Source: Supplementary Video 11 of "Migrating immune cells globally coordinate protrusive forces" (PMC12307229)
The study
The authors film mouse dendritic cells, matured from immortalized blood progenitors, crawling towards the chemokine CCL19 in confining environments, and ask how actin, the nucleus and the surroundings interact. DOCK8 is an exchange factor that interacts with Cdc42, a regulator of actin.

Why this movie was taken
It shows a Dock8−/− cell in the bead assay, for comparison with wild-type cells filmed separately. The cell moves between glass and a deformable agarose layer containing fluorescent beads (nominally 1 µm). LifeAct-eGFP reports actin (black on a light background, although its label is in white text), Hoechst the nucleus (blue), and the beads are red. The first part is a top view; the second is a lateral (side) projection of the same cell, scale bar 2 µm. Title cards occur. Spinning-disc confocal stacks with 0.1 µm z-steps; the methods give one every 30 s for about 20 min, but the printed clock reads 31 min in the last frame.

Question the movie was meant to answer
Does a bead change position as different parts of a Dock8−/− cell pass beneath it, and if so, when and by how much?

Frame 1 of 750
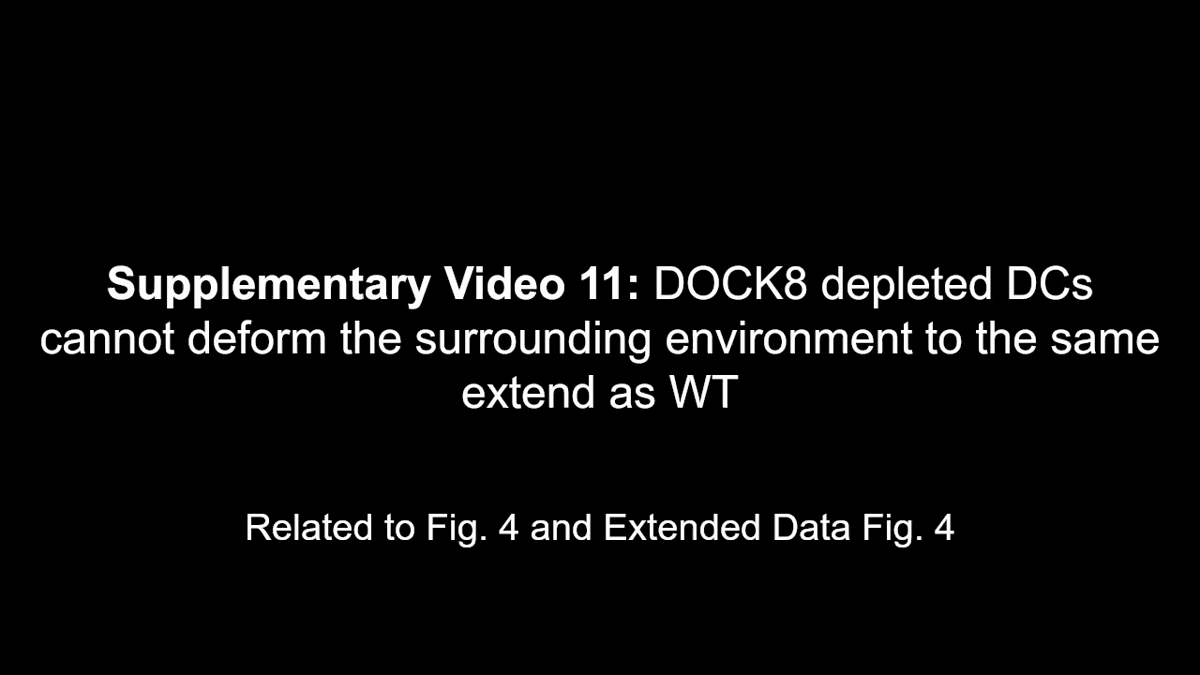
A mature dendritic cell crawls towards CCL19, which it senses through the receptor CCR7, and under agarose it must make its own room between stiff glass and a soft gel roof. In confined leukocytes generally, actin polymerisation pushes the front forward and myosin II contracts the rear, while the nucleus, the bulkiest and stiffest organelle, is the hardest part to fit through. Work on other leukocytes describes a further actin pool that pushes outward against a compressing load, dependent on WASp, an Arp2/3 activator downstream of Cdc42. DOCK8 loads Cdc42 with GTP, so a Dock8−/− cell probably has less of this pushing actin, though its nucleus and cell body still take up space. Beads embedded in the agarose act as local displacement gauges: a bead lifted under the leading actin, the cell centre or the nucleus would show which part deforms the gel. They report displacement, and force only if the gel's stiffness is known.

No cell is visible yet, only a title card saying that DOCK8-depleted cells deform their surroundings less than wild type. That is the authors' conclusion; this movie contains the mutant alone, so it can show how far a bead moves here, but the comparison depends on separate wild-type recordings.

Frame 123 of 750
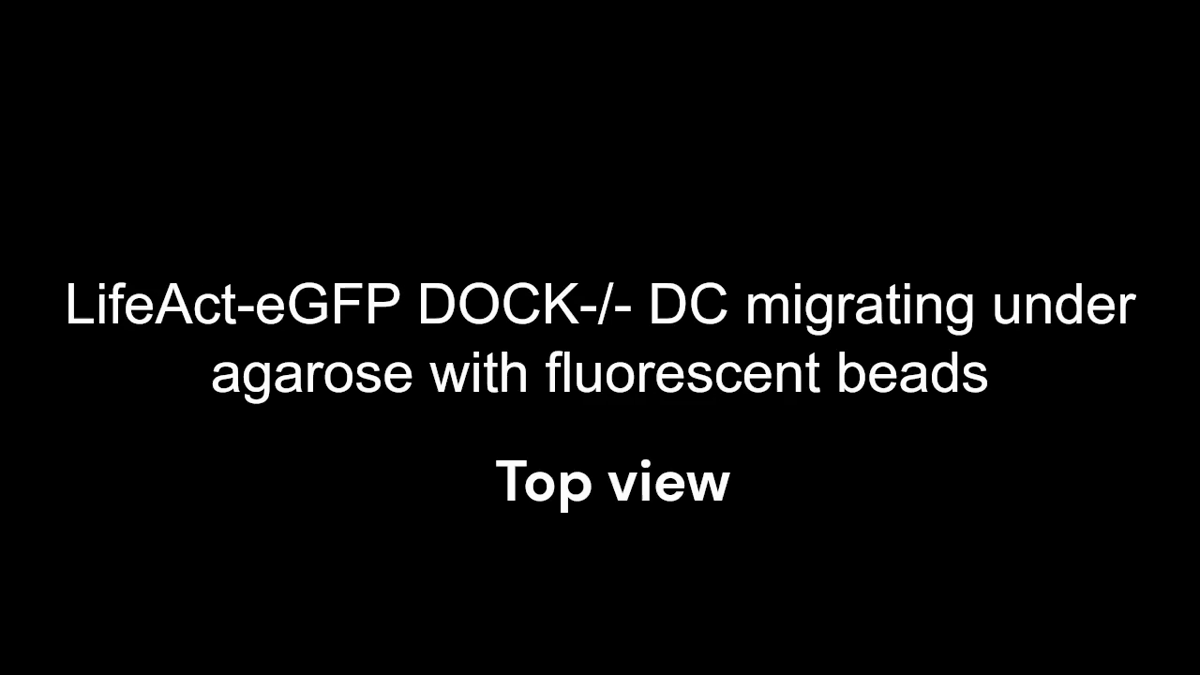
The Dock8−/− dendritic cell has still not appeared; a second title card only announces the top view of a LifeAct-eGFP cell migrating under bead-loaded agarose, so there is no behaviour to interpret yet.

Seen from above, the cell will show where its actin and nucleus lie along the direction of travel, and so which part is beneath a given bead at a given time. This view is weak on the main question, because a cell pushing against its roof should lift the gel mostly along the vertical axis, and a bead raised straight up would hardly shift in a top projection. Sideways bead movement would instead suggest that the cell is shearing or shouldering the gel aside as it passes. LifeAct marks filamentous actin wherever it lies, so a dense patch here would show where actin gathers, without showing that it pushes.

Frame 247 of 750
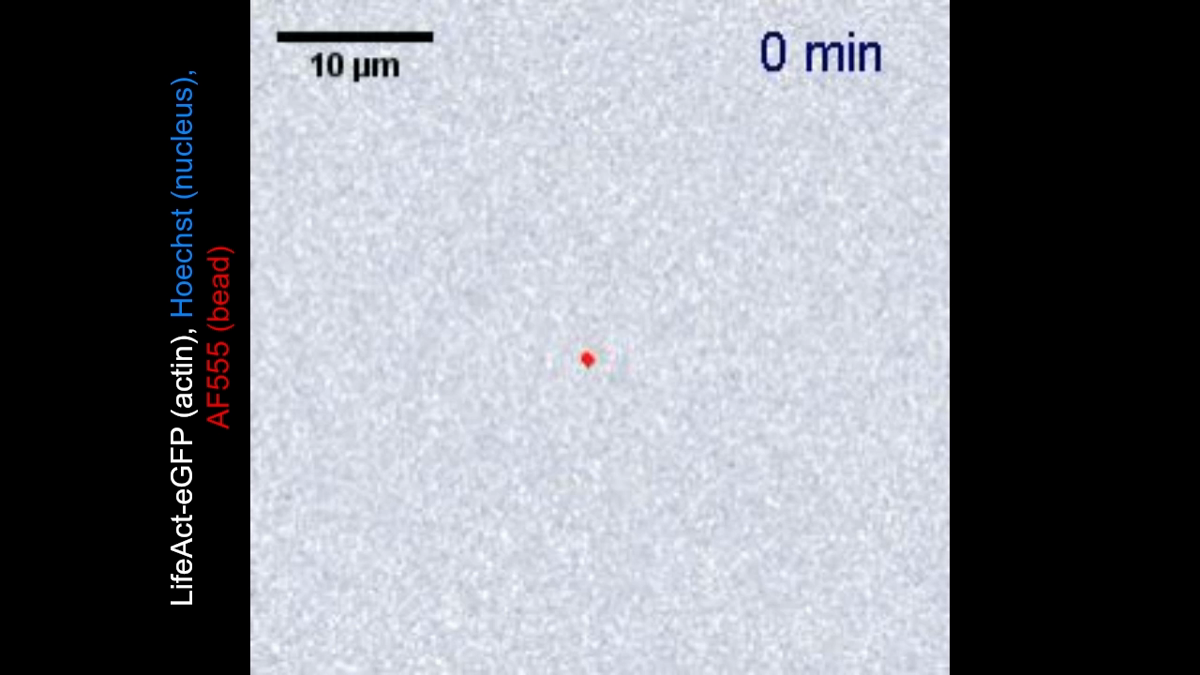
The agarose appears to be at rest at 0 min: one bead sits in the middle of the field, and neither LifeAct nor Hoechst rises above background, so the Dock8−/− cell has not yet entered. The bead is about 20 µm from the nearest edge of the view. Displacement in a soft elastic gel fades with distance from the load, so this is probably the bead's unloaded position, the baseline for any later shift, provided no earlier cell left the gel deformed.

With a single bead, the gel is sampled at one point, and the cell will scan itself past it: if it crawls straight beneath, its front, centre and nucleus should load that spot in turn, so timing will stand in for position along the cell. An elastic gel should also let the bead return once the cell leaves. No second bead is visible to separate a small shift from stage drift.

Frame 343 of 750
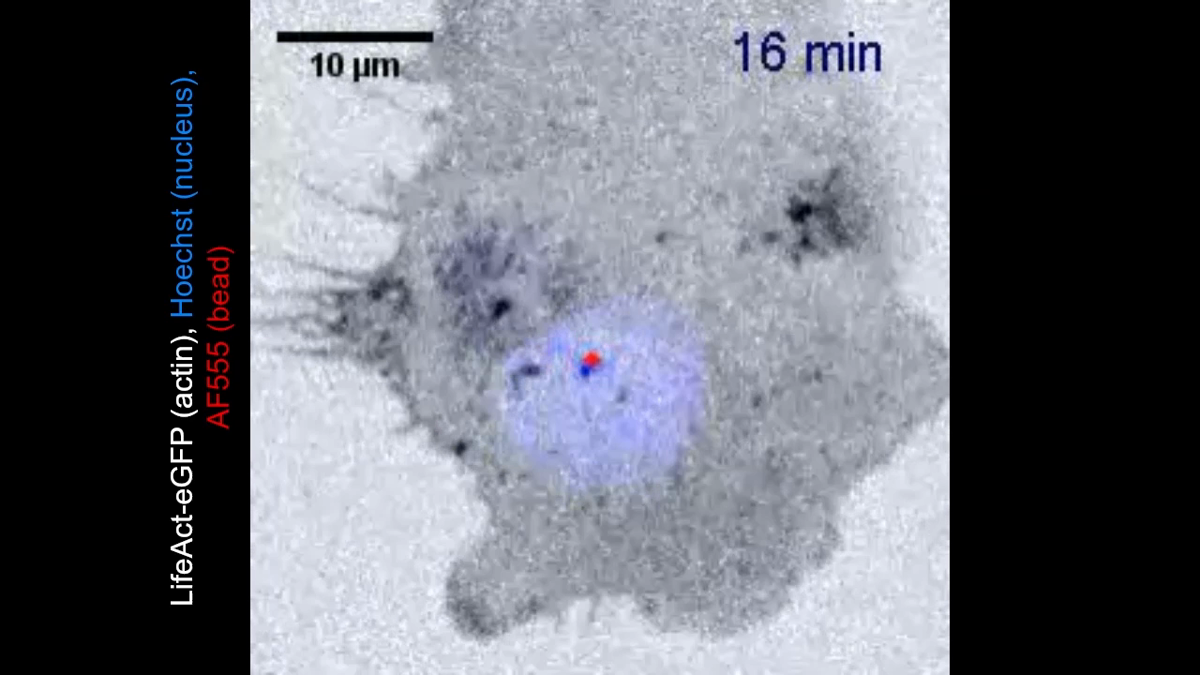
The Dock8−/− dendritic cell crawls beneath the bead and scans its parts past it in order: the lamellipodium enters by 2 min, advances about 4 µm per minute and reaches the bead at about 7 min, the region ahead of the nucleus lies there until about 11 min, and the nucleus arrives at about 12 min and still covers it at 16 min. The nucleus trails a broad, flat front at about 3 µm per minute and slows to about 2 once under the bead, without stalling. Fine fibres at the rear by 12 min are probably retraction fibres left as it pulls free.

The front splits around the bead at 7-9 min and closes beyond it, leaving a small gap in LifeAct, so the bead or nearby gel probably acts as a local obstacle. LifeAct gathers along this closing cleft into a dense patch a few micrometres ahead of the bead at 10-14 min. A smaller focus stays beside the bead at 13-16 min while the nucleus slides past, perhaps actin assembled at the contact; neutrophil WASP collects where the substrate indents the membrane (PMC8719638). A diffuse LifeAct cloud behind and beside the nucleus misses the bead.

The bead shifts forward about 0.6 µm, mainly between 9 and 12 min and before the nucleus covers it. It had wandered only 0.2 µm before contact, so slight shear is likely; lift remains unmeasured.

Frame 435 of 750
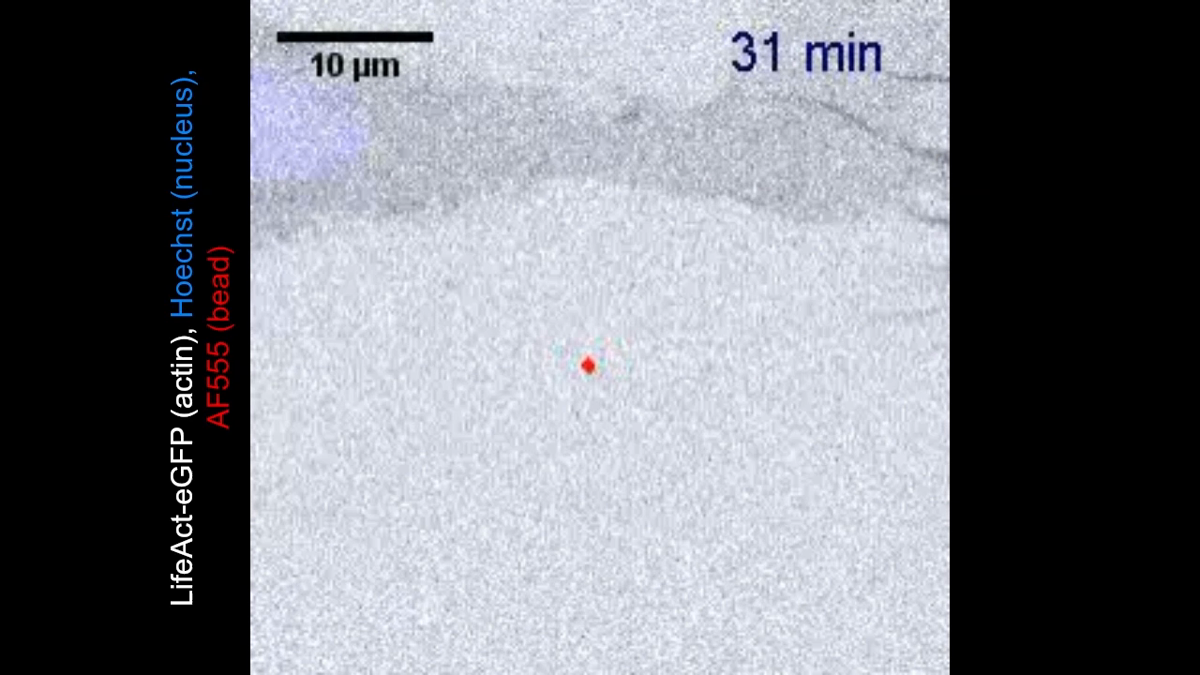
The Dock8−/− cell turns and then unloads the bead: from about 16 min its nucleus swings onto a heading some 70° from its earlier one as the cell withdraws its side lobe. The nucleus leaves the bead at 18-19 min, the trailing margin lies there at 21 min, and the bead is free by about 22 min. After its slower stretch the nucleus picks up again to about 3 µm per minute, so the squeeze does not hold it back for long. LifeAct foci cling around the bead at 19-21 min, and a dense spot close by is drawn out into a fibre at 22-23 min as the rear pulls forward, probably marking lingering attachments.

The bead slips back by about 0.3 µm and a similar distance to one side, mainly at 22-24 min, as the cell departs. That fits elastic recoil, but the slow slip could equally be drift. The diffuse actin cloud beside the nucleus misses the bead.

A second cell with fainter LifeAct appears by 23 min, touches the bead with its front at 28-29 min and withdraws that lobe by 30 min. Its nucleus enters about 12 µm to one side of the first one's entry, but its front converges on the first cell's trailing fibres. The bead at 31 min is therefore not a wholly undisturbed endpoint. Lift is still unmeasured.

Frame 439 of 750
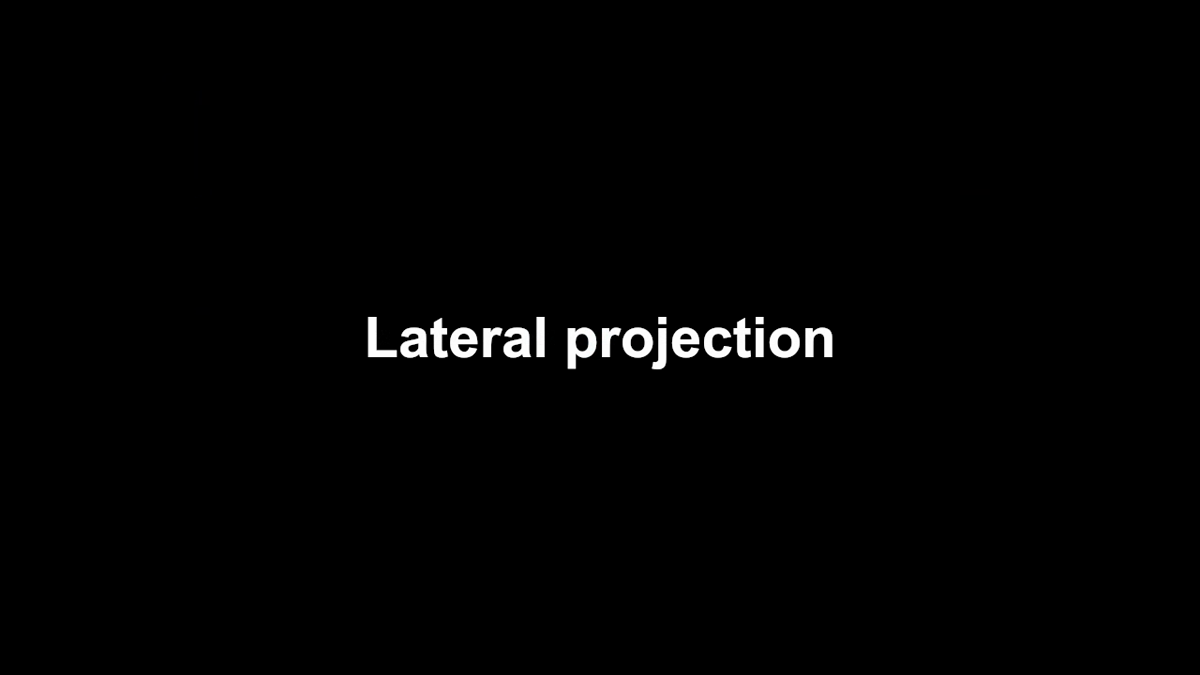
The Dock8−/− cell shows no new behaviour here, as a title card only announces the side view of the same passage. This view can finally show the vertical push, because a cell making room for itself should raise its soft roof, and the bead with it.

The top view sets the timing. A rise at about 7-11 min would point to the front or the region ahead of the nucleus, and a rise confined to about 12-18 min would point to the bulk of the nucleus. An elastic gel should let the bead sink back by about 22 min. If the bead stays level, the cell may be pushing weakly, but the bead could also lie too high in the gel to feel it.

A side projection may merge structures across the cell's width, so the actin patch ahead of the bead and the cloud beside the nucleus could seem to lie on the bead's path although both missed it.

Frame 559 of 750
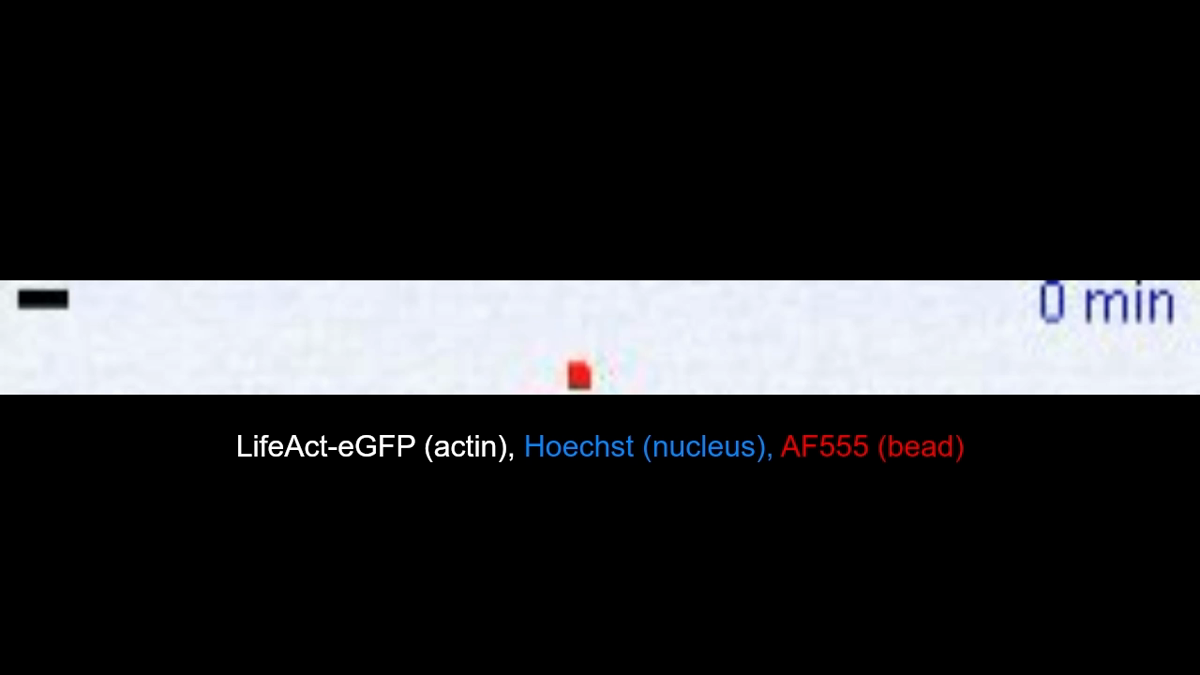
The gel is back at its unloaded state, now seen from the side: the clock restarts at 0 min, neither LifeAct nor Hoechst marks a cell, and the single bead rests just above the lower limit of the view. If that limit lies close to the glass, which is not marked, the bead sits at the very underside of the agarose, where a cell has to wedge in. My worry that the bead might lie too high to feel the cell is therefore weaker.

By the 2 µm bar, the bead is about 1 µm tall and has roughly 3 µm of visible space above it, so a rise of a micrometre or two should be readable. Shifts of only a few tenths of a micrometre would be hard to trust, because depth is blurred more than lateral position. This height is the baseline for lift as the Dock8−/− front, and then its nucleus, pass beneath.

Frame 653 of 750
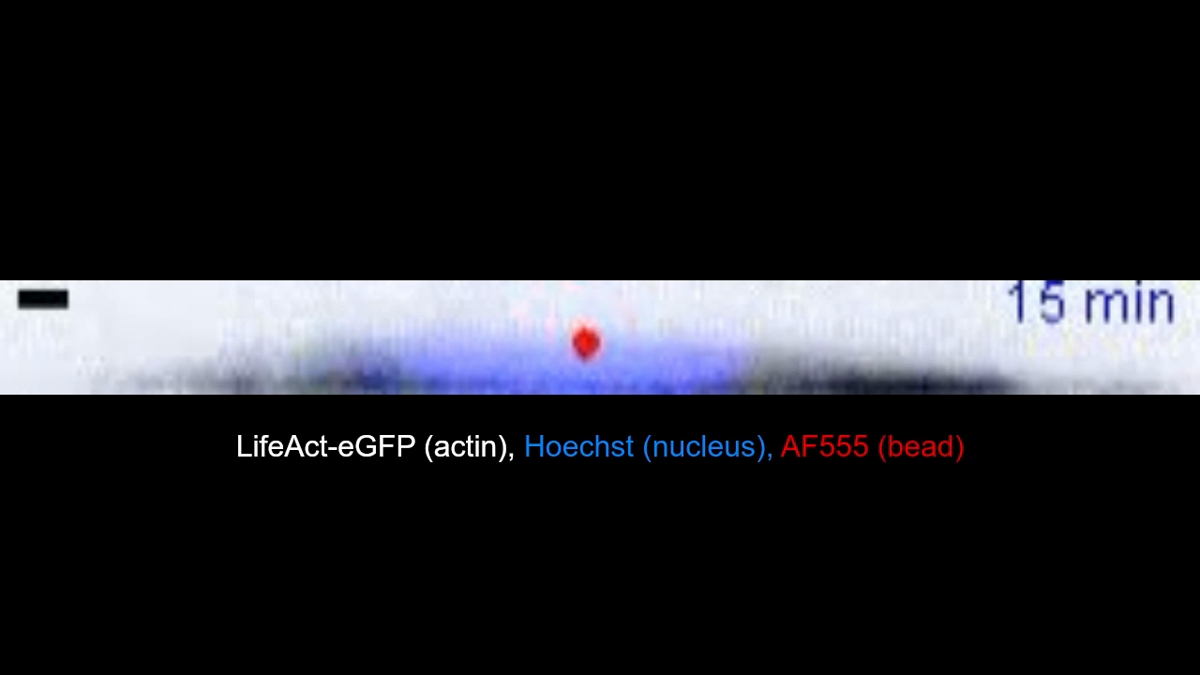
The Dock8−/− cell does raise its gel roof, and most of the lift comes as the nucleus arrives. The thin, LifeAct-rich front reaches the bead at about 7 min with almost no rise. At 10-11 min the thicker actin-containing region ahead of the nucleus lies beneath, and the bead is up only about 0.3-0.4 µm, near the limit of trust. It then climbs steeply, passing half its final height at about 12 min as the nucleus's leading edge comes within a micrometre or two. By 13 min the nucleus's leading part is under it and the bead is about 1.4 µm above baseline, a height it holds to within 0.2 µm through 15 min.

The nucleus and surrounding cell body probably act as a bulky wedge. No separate earlier peak from a pushing actin pool appears, but the densest LifeAct seen ahead of the bead belongs to the patch that never passed beneath it, and the focus beside the bead could add to the lift. In the study's wild-type bead recording, the bead is already near full height as LifeAct foci and a compact pool approach, before the nucleus reaches it. The mutant's late rise therefore differs in timing; heights cannot be compared, because that wild-type side view has no scale bar.

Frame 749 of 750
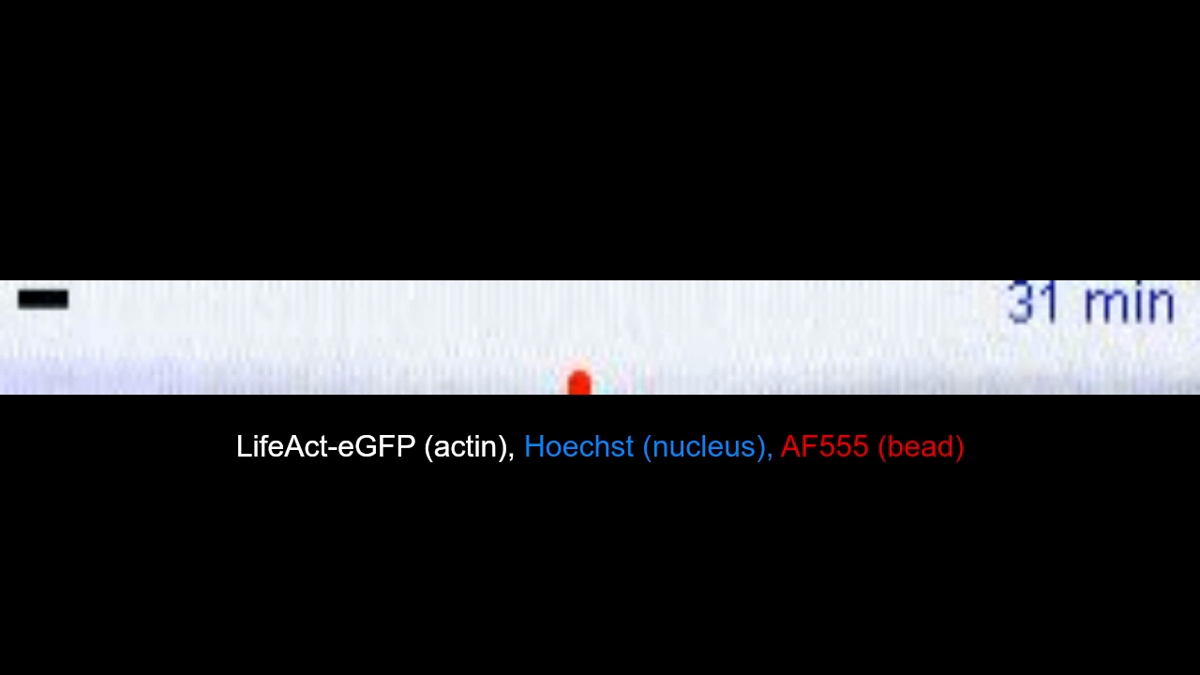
The gel roof springs back as the nucleus leaves, so the bead is lowered in step with the Dock8−/− cell's thickest part. The bead stays about 1.5 µm up until 17 min. At 18 min the rear of the nucleus still supports it at about 1 µm, and at 19 min, with the nuclear edge just passing, it is about 0.8 µm up. By 20 min the nucleus has moved ahead and only the thinner, actin-containing rear lies beneath, and the bead has dropped to about 0.3-0.4 µm. It is at baseline by 21-22 min. This near-complete return points to elastic deformation rather than permanent damage to the gel.

Rise and fall thus bracket the nucleus, while the actin-containing zones directly ahead of and behind it coincide with much less lift. That supports passive wedging by the nucleus and surrounding cell body, though actin foci at the bead could contribute, and this bead missed both the dense front patch and the diffuse cloud. The second cell's front, which touched the bead at 28-29 min, does not lift it detectably. The slightly lower bead at 31 min is within the blur and clipped by the view's lower limit. One bead and one cell cannot establish the difference from wild type.

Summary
A dendritic cell under agarose must lift its soft roof to make room, and a bead in the gel reports that lift. The Dock8−/− cell sends in a thin, LifeAct-rich front, which reaches the bead at about 7 min, splits around it and closes beyond it, barely raising it. The actin-containing region ahead of the nucleus lifts it perhaps 0.3-0.4 µm at 10-11 min. As the nucleus arrives at about 12 min the bead climbs steeply, to 1.4 µm by 13 min, and stays near 1.3-1.5 µm until 17 min. It is still about 1 µm up over the nucleus's rear at 18 min, falls to 0.3-0.4 µm over the thin rear at 20 min, and is at baseline by 21-22 min. The cell turns as it passes and pulls its rear in behind it, leaving fine fibres. Lift therefore follows the nucleus and its surrounding cell body, probably as a bulky wedge, and the gel recovers elastically. A second cell brushes the bead at 28-29 min without measurable lift.

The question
Yes. The bead moves mainly upward, by about 1.4-1.5 µm, while the nucleus is beneath it (about 12-18 min). The front gives almost no lift and the pre-nuclear region only a small, marginal one; sideways shift is about 0.6 µm, probably slight shear, with drift a possible part. Side-view frames 559 (baseline), 653 (rise and plateau) and 749 (return) show this; top-view frames 343 and 435 place the cell's parts. The movie answers clearly for this bead, but only partly for the mutant: it has one bead, blurred depth, and dense actin that mostly missed the bead. In the study's wild-type bead movie the bead nears full height before the nucleus arrives, as a compact actin pool approaches. The timing differs as expected if the mutant lacks that push, but the wild-type side view has no scale bar, so reduced height cannot be shown here.

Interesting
First, the Dock8−/− cell still gathers LifeAct, but not as the compact pool ahead of the nucleus seen in the wild-type bead movie. It forms a passing patch where the front closes beyond the bead, a focus held beside the bead under the nucleus, and a diffuse cloud behind and beside the nucleus that also carries a little Hoechst signal, so it may partly be an organelle-rich region. Some actin may assemble at indentations without DOCK8. I am fairly sure of the structures, but not that they push. Beads directly over them, with and without Arp2/3 inhibition, would test this.

Second, the nucleus slows from about 3 to 2 µm per minute while it lifts the bead, then recovers to about 3. Load could slow it, but the cell is also turning at that time. Confidence is low to moderate with one cell; stiffer agarose should reveal a threshold where the nucleus stalls, perhaps sooner without DOCK8.

Third, a second cell withdraws the lobe touching the bead and converges on the first cell's trailing fibres, though it enters about 12 µm to one side. It might follow a loosened channel or deposited fibres, or both cells may simply follow the same CCL19 gradient. Confidence is low with two cells; tracking many successive cells, or rotating the gradient after the first passes, would separate these.

